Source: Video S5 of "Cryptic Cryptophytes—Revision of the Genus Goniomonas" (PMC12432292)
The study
The authors isolate heterotrophic, colourless, single-celled goniomonads (cryptophyte relatives) from marine, brackish and freshwater sites, grow them as cultures fed on bacteria, and compare strains by light microscopy, scanning electron microscopy and 18S rDNA sequences.

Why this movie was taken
It appears to be part of the light-microscopic documentation of living cells. The frames show a single cell in greyscale in one panel with a black border. The methods describe differential interference contrast with a 100x oil objective on cultures in Petri dishes with coverslips; earlier recordings used a video-enhanced system that suppresses noise and amplifies contrast, later ones a digital camera. There is no fluorescent marker; grey levels are optical contrast, not a reporter. No treatment is stated. Strain, species, habitat, frame interval, playback speed and scale are not given for this movie.

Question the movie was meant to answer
Not stated; probably, what do the living cell's outline, visible contents, flagella and movement look like in this strain?

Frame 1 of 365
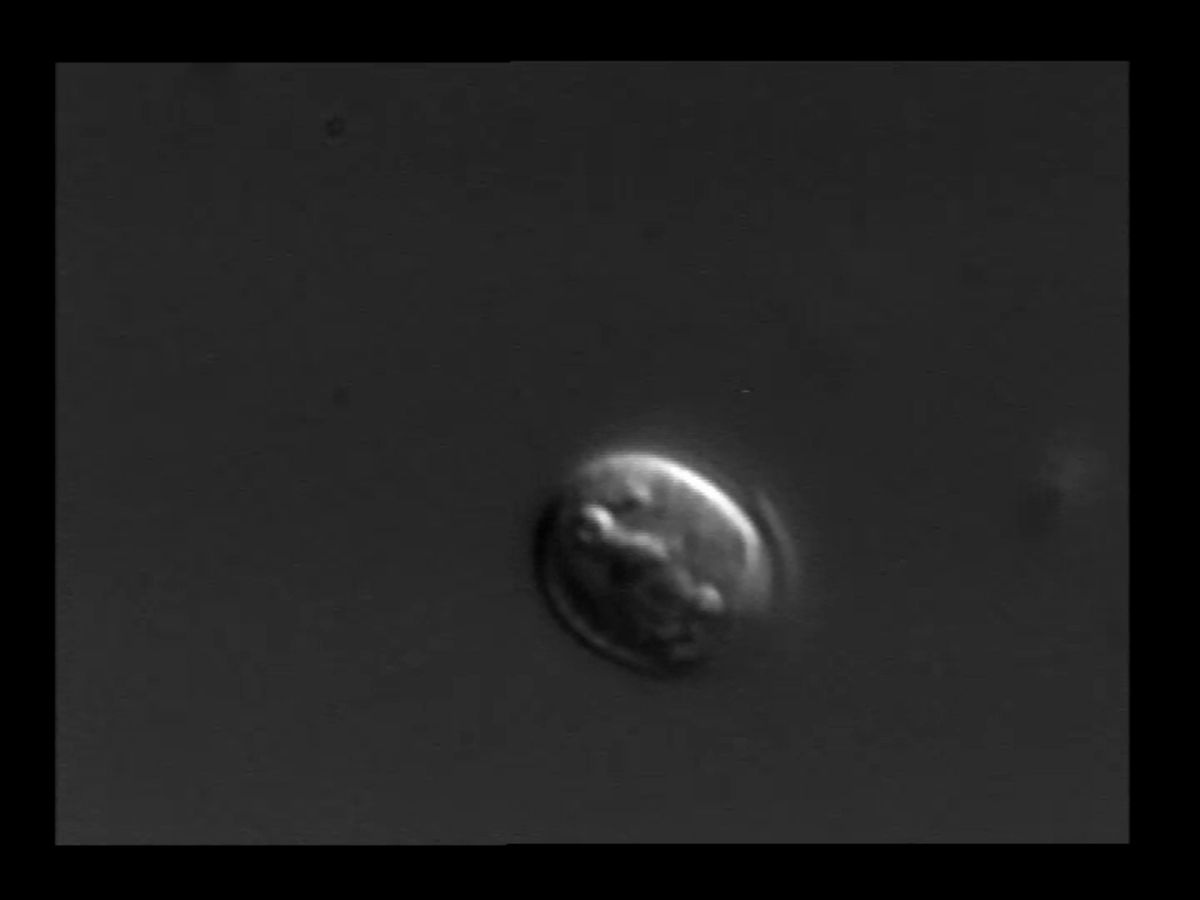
This is a single living goniomonad, a colourless relative of the cryptophyte algae that has no photosynthetic plastid and lives by eating bacteria. In goniomonads studied elsewhere, the cell is flattened and stiffened by a periplast of protein plates under and over the membrane. Two flagella arise near one front corner and drive swimming close to surfaces and probably help bring in prey. Bacteria are taken up at the anterior end, ejectisomes lie there ready to discharge, and freshwater forms pump out water with a contractile vacuole. With no treatment or marker, the recording simply asks how this strain is built and moves when alive.

The cell looks intact, with a smooth, firm oval outline, as expected if the periplast holds its shape. Several refractile bodies lie in an uneven row across the cytoplasm; they are probably food vacuoles or storage granules, although an ejectisome row cannot be excluded, since the contrast reports only refractive differences. A faint arc just beyond one end could be a flagellum curving past the cell, or only an optical fringe of its edge. No flagellum is clearly resolved, so I cannot yet assign the front, and one frame cannot show whether the cell is swimming or resting.

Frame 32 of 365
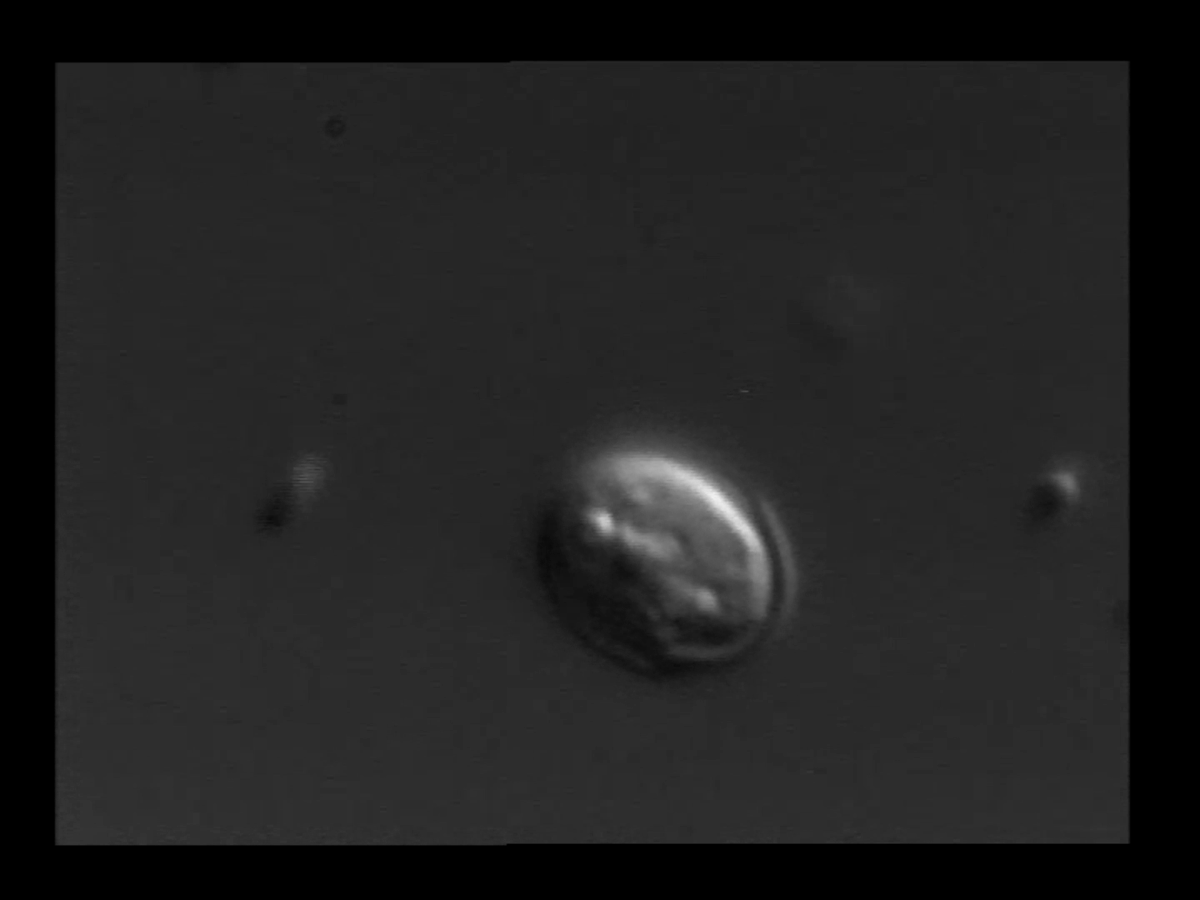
The goniomonad stays in place and swims nowhere over this interval: its outline, tilt and the order of its refractile bodies all hold. That points to a resting or lightly attached cell, with the periplast keeping its shape. The same bodies persist without streaming, fusing or moving to the edge, so neither transport nor discharge is visible. The lower margin sharpens while the upper edge and granules soften, and a distant particle sharpens almost in place, so this is mostly a change of focal level, although a slight tilt of the cell may add to it.

The arc beyond one end stays put and becomes clearer, which weakens the idea of a beating flagellum and favours a still flagellum, a thin cell margin or an optical fringe.

A small body, probably a bacterium, enters the focal layer and passes the cell about a cell length away. It shows no deflection toward the cell, so there is no sign of a feeding current or capture; drift or its own swimming would explain its path.

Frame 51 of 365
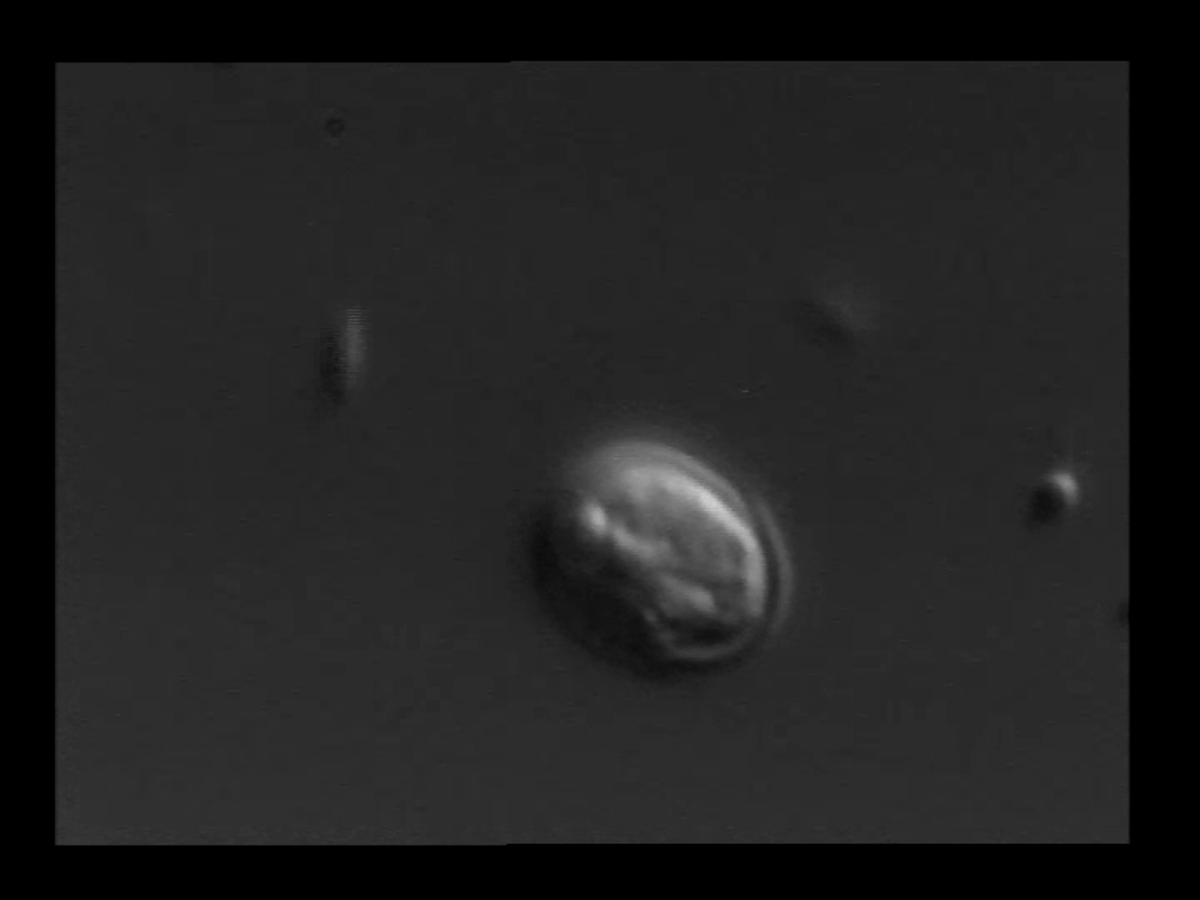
The goniomonad keeps its body in place while a thin structure, probably a flagellum, starts to show along its upper edge. From about frame 41 a pale rim separates from that edge and changes its curve and sharpness from frame to frame, sometimes blurring between video lines. That is too quick for a fixed cell margin or a slow focus change alone, so a flagellum moving close against the surface is the better reading; focus probably helps to reveal it. With its free end unresolved, the identification is still tentative. The arc beyond one end does not share this movement.

A probable bacterium swims past uncaptured. It first edges away from the cell, slows, then reverses and heads back along a curved path, covering more ground per step toward the end. Another small particle on the cell's far side stays fixed, so bulk flow is unlikely and self-propulsion is more likely than the drift I allowed earlier. The bacterium stays roughly a cell length away and is not drawn in, so there is no evidence of a feeding current reaching that far.

The refractile bodies keep their order; the apparent broadening of one of them is probably optical, not vacuole growth.

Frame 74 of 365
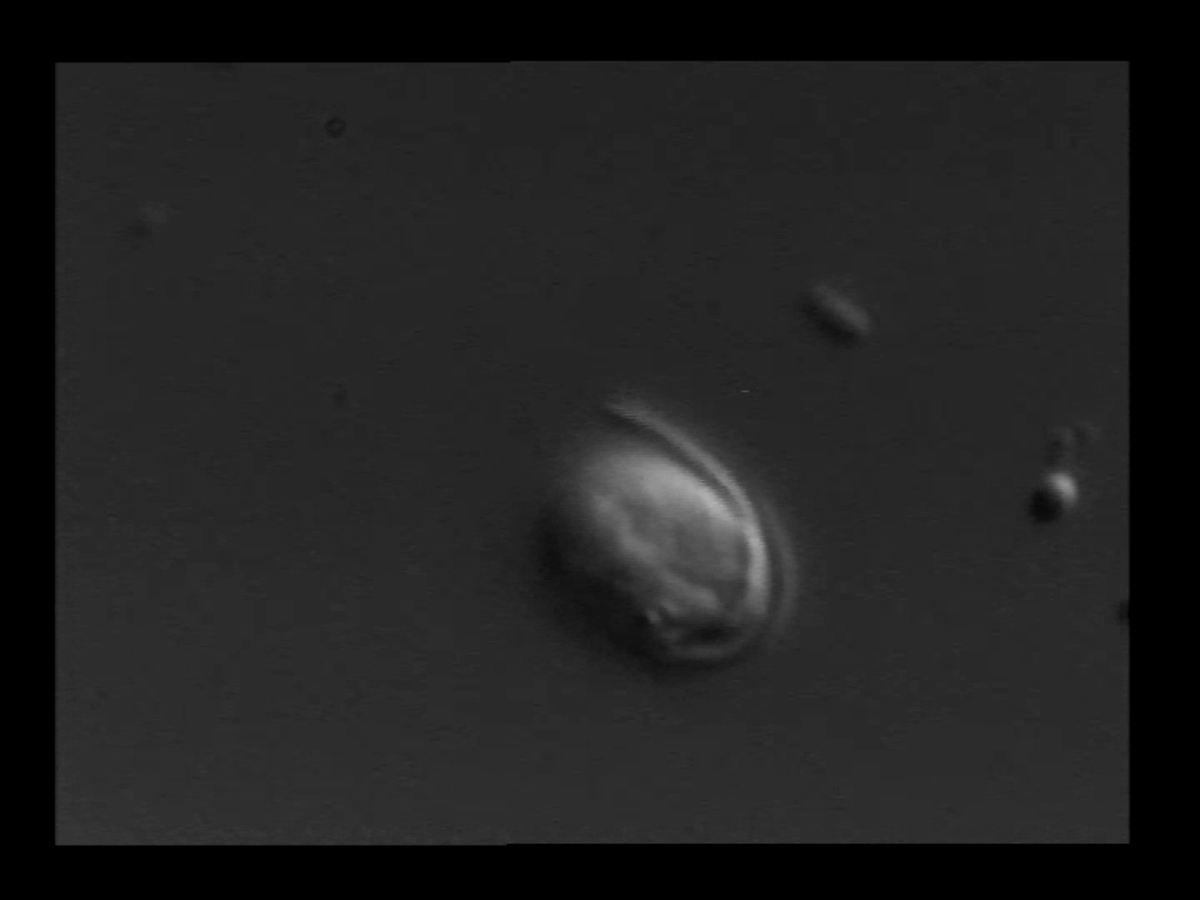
The goniomonad swings a flagellum away from its body while the body itself stays put. The rim along the upper edge keeps blurring from line to line, most strongly just before the swing, and then between one frame and the next it stands off as a slender filament with a free tip. That confirms the moving rim as a flagellum that had been pressed along the surface. The shaft then wavers around the extended position for a few frames, and by frame 74 its tip is already beginning to bend back.

In eukaryotic flagella generally, dynein slides the axoneme's microtubules to bend the shaft, so active bending is likely here, although passive release cannot be excluded. The shaft merges with the cell toward the arc-bearing end, making that the tentative front. The separate outer arc does not move with it and could be the second flagellum. Because the cell is not displaced, it is probably attached.

The swimming bacterium leaves uncaptured. The granules soften while a stationary rod nearby sharpens, again pointing to focus change rather than loss of contents.

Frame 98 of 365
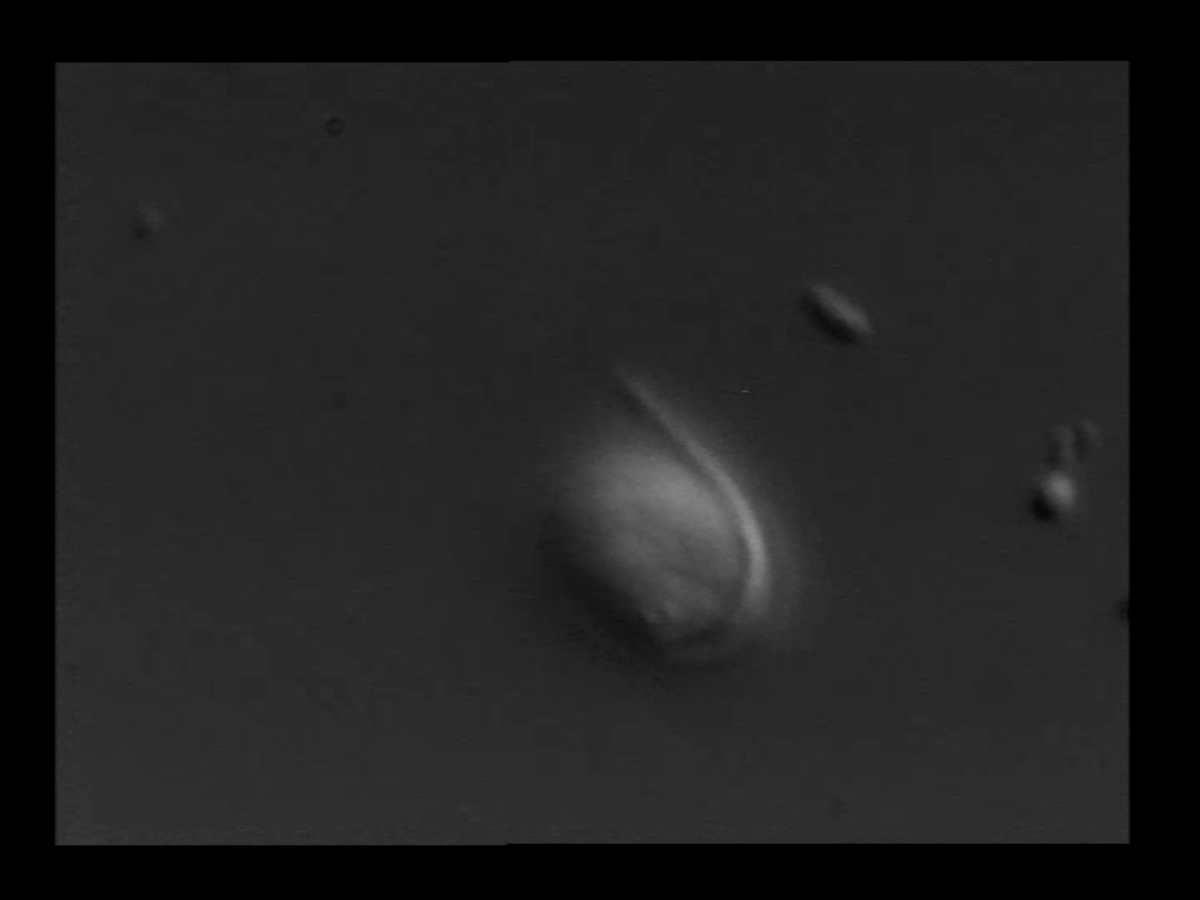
The goniomonad bends its flagellum back toward the body twice and each time swings it out again, while the basal part keeps its curve around one end of the cell. The distal shaft curls over the upper edge, lying closest at about frame 79, lifts, curls in again less deeply at about frames 84-86 with its tip smeared by rapid motion, then moves outward, straightens and stays nearly there from about frame 90. My earlier idea of passive release is weakened: repeated return bends followed by re-extension fit dynein-driven bending confined mostly to the distal part. The body does not shift, so these intermittent strokes are not propelling it; attachment probably resists them. No prey moves toward the cell, and the nearby rod, probably a bacterium, stays put.

As focus moves away from the granules, the shaft and rod stay distinct, placing the flagellum's outer part at a different depth from the cell interior. Faint oblique lines now appear on the body, possibly periplast ridges. The outer arc fades with this focus change, so whether it is a second flagellum remains unresolved.

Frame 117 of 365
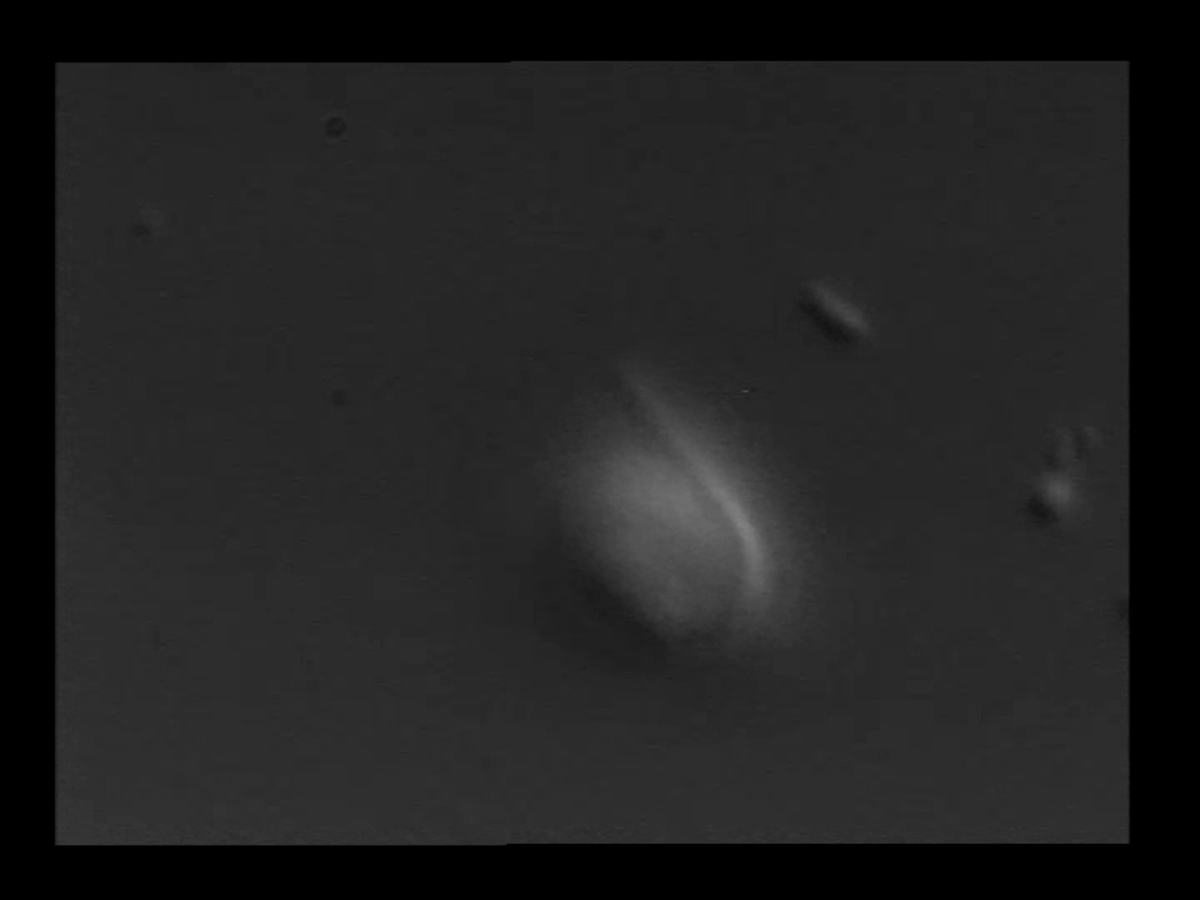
The goniomonad now holds its flagellum extended rather than beating it. The basal part keeps its curve around the tentative front, and the distal shaft only sways slightly and straightens a little, with no return to the body like the earlier stroke. Its activity therefore looks intermittent, with pauses between strokes. The axoneme probably holds a near-static bend with little net dynein-driven sliding, though thermal motion or residual dynein activity could produce the sway, and a quick stroke between sampled moments could be missed.

The body does not move, so the cell probably remains attached, and the nearby rod, probably a bacterium, is not drawn in. This quiet posture generates no detectable feeding current.

Focus keeps moving away from the cell. The oblique lines vanish while the shaft, though softening, stays traceable. That order fits lines on the surface, between interior and flagellum, modestly supporting the periplast reading. The outer arc is also lost, so a second flagellum remains unconfirmed.

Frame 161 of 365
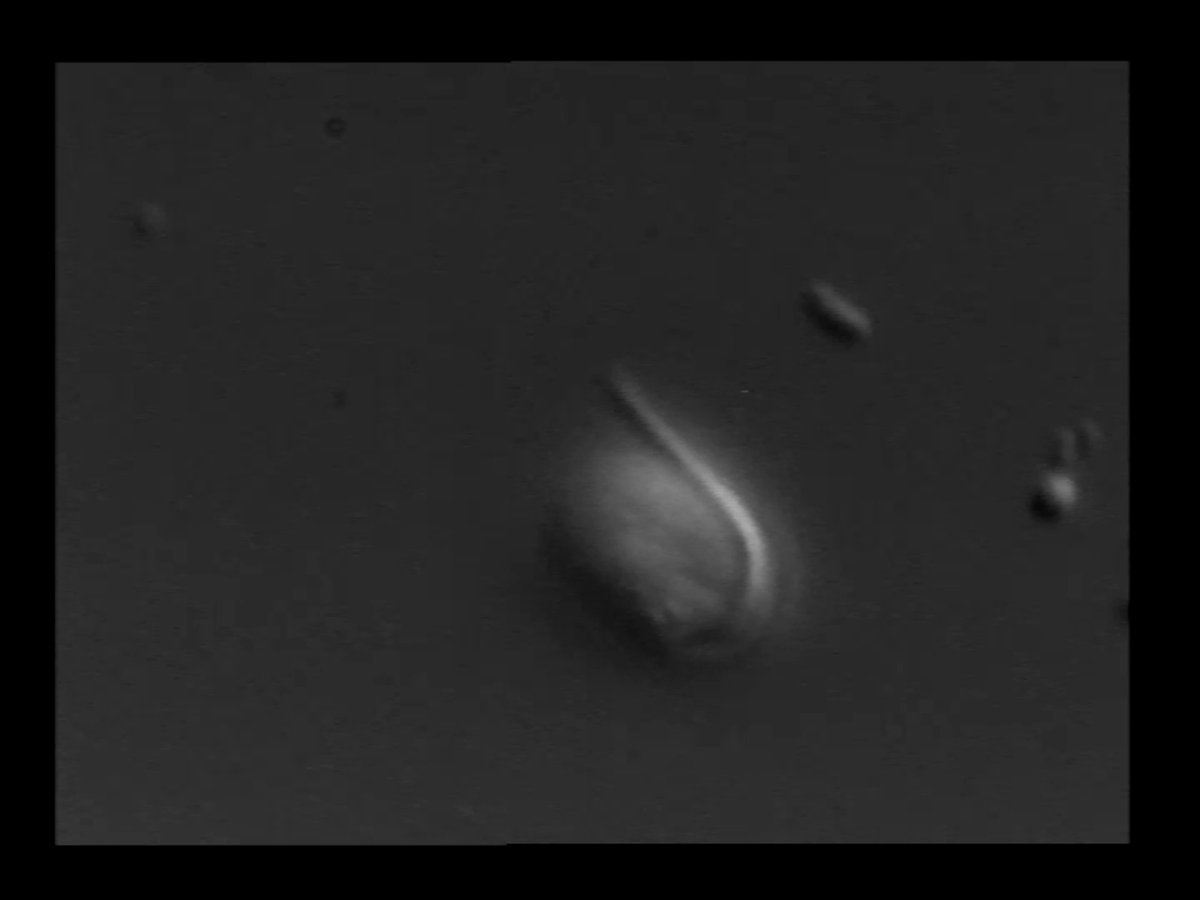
The goniomonad keeps its flagellum extended, so the pause between strokes continues. The basal bend still wraps around the tentative front, and the distal shaft only shifts slightly toward the cell, with brief jitter near the tip and no full return stroke. A bend held this steadily suggests that dynein activity is balanced or low, leaving the axoneme's stiffness to set its shape, although quick small movements clearly still occur. The body does not move, and the neighbouring rod, probably a bacterium, is neither displaced nor captured.

As focus returns toward the cell, the oblique surface lines reappear in the reverse of the order in which they were lost. This supports a fixed superficial structure, probably periplast relief. Small refractile bodies also emerge near the tentative front; ejectisomes or small vacuoles are both possible. A curved rim now continues from the flagellum's base around this end, and the faint outer arc returns alongside it. Either could be a second flagellum, but a cell margin or optical fringe would look similar.

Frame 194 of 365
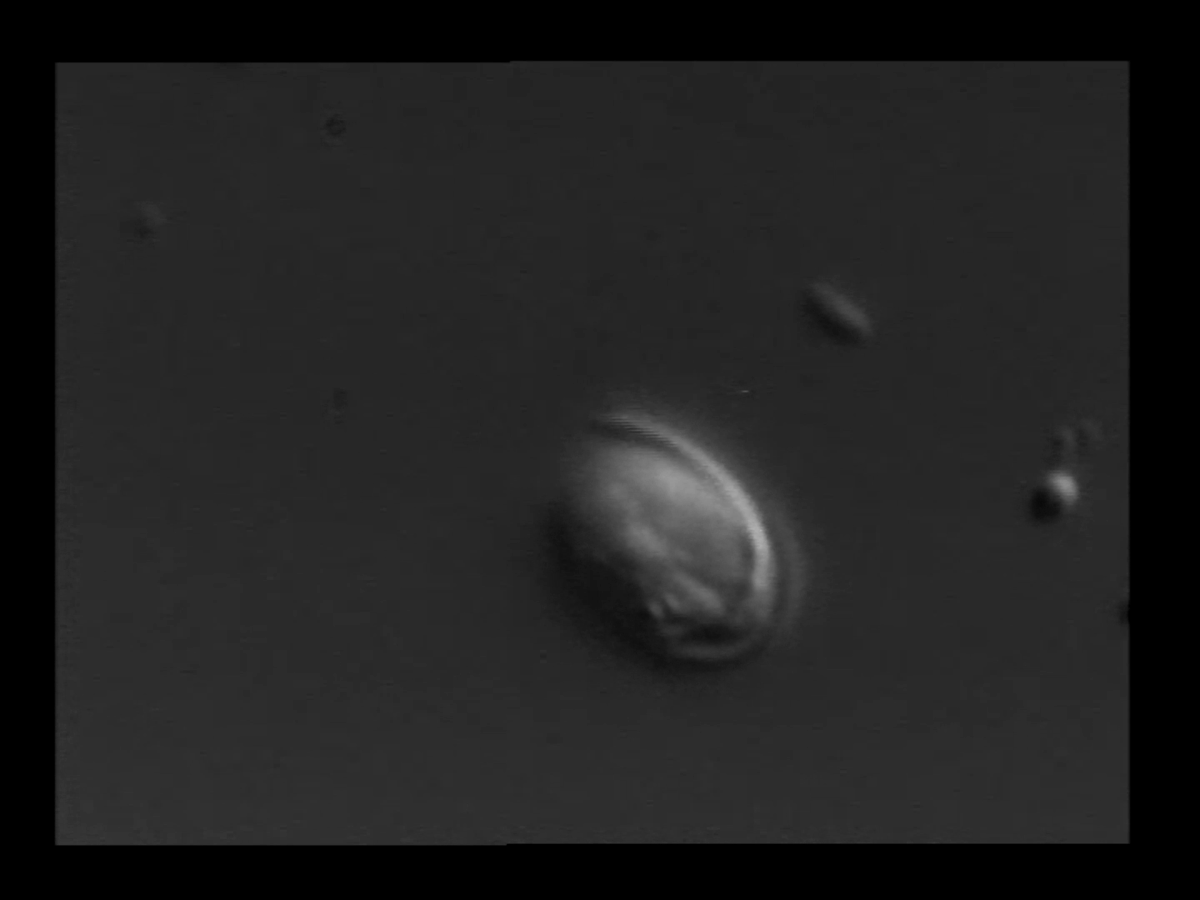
The goniomonad ends its pause and strokes the flagellum back over its body. The shaft first stays extended, with several small, fast flutters of its distal half between about frames 177 and 190 but no full return. At about frames 191-193 the distal part then curls over the cell's upper edge, its tip still moving fast. The flutters look like small bends preceding the full stroke. The basal curve barely changes, so dynein-driven sliding probably produces net bending mainly in the distal axoneme, as in the earlier strokes. The body is not visibly jolted and the nearby rod, probably a bacterium, is not drawn in, so the cell is probably still anchored, with no visible feeding.

As focus returns to the depth of about frame 65, the inclusions do not return to their former pattern: the rounded refractile body far from the tentative front is missing, and a body nearer the middle stands out instead. The cell has probably shifted its contents or rolled slightly while focus was elsewhere. The small bodies near the front remain in place without discharge, so ejectisomes remain only a possibility there. A rim runs from the basal shaft around the front toward them, and may be the flagellum's proximal part or the cell margin. The outer arc stays still during the stroke, as a quiet second flagellum would; a margin or fringe remains possible.

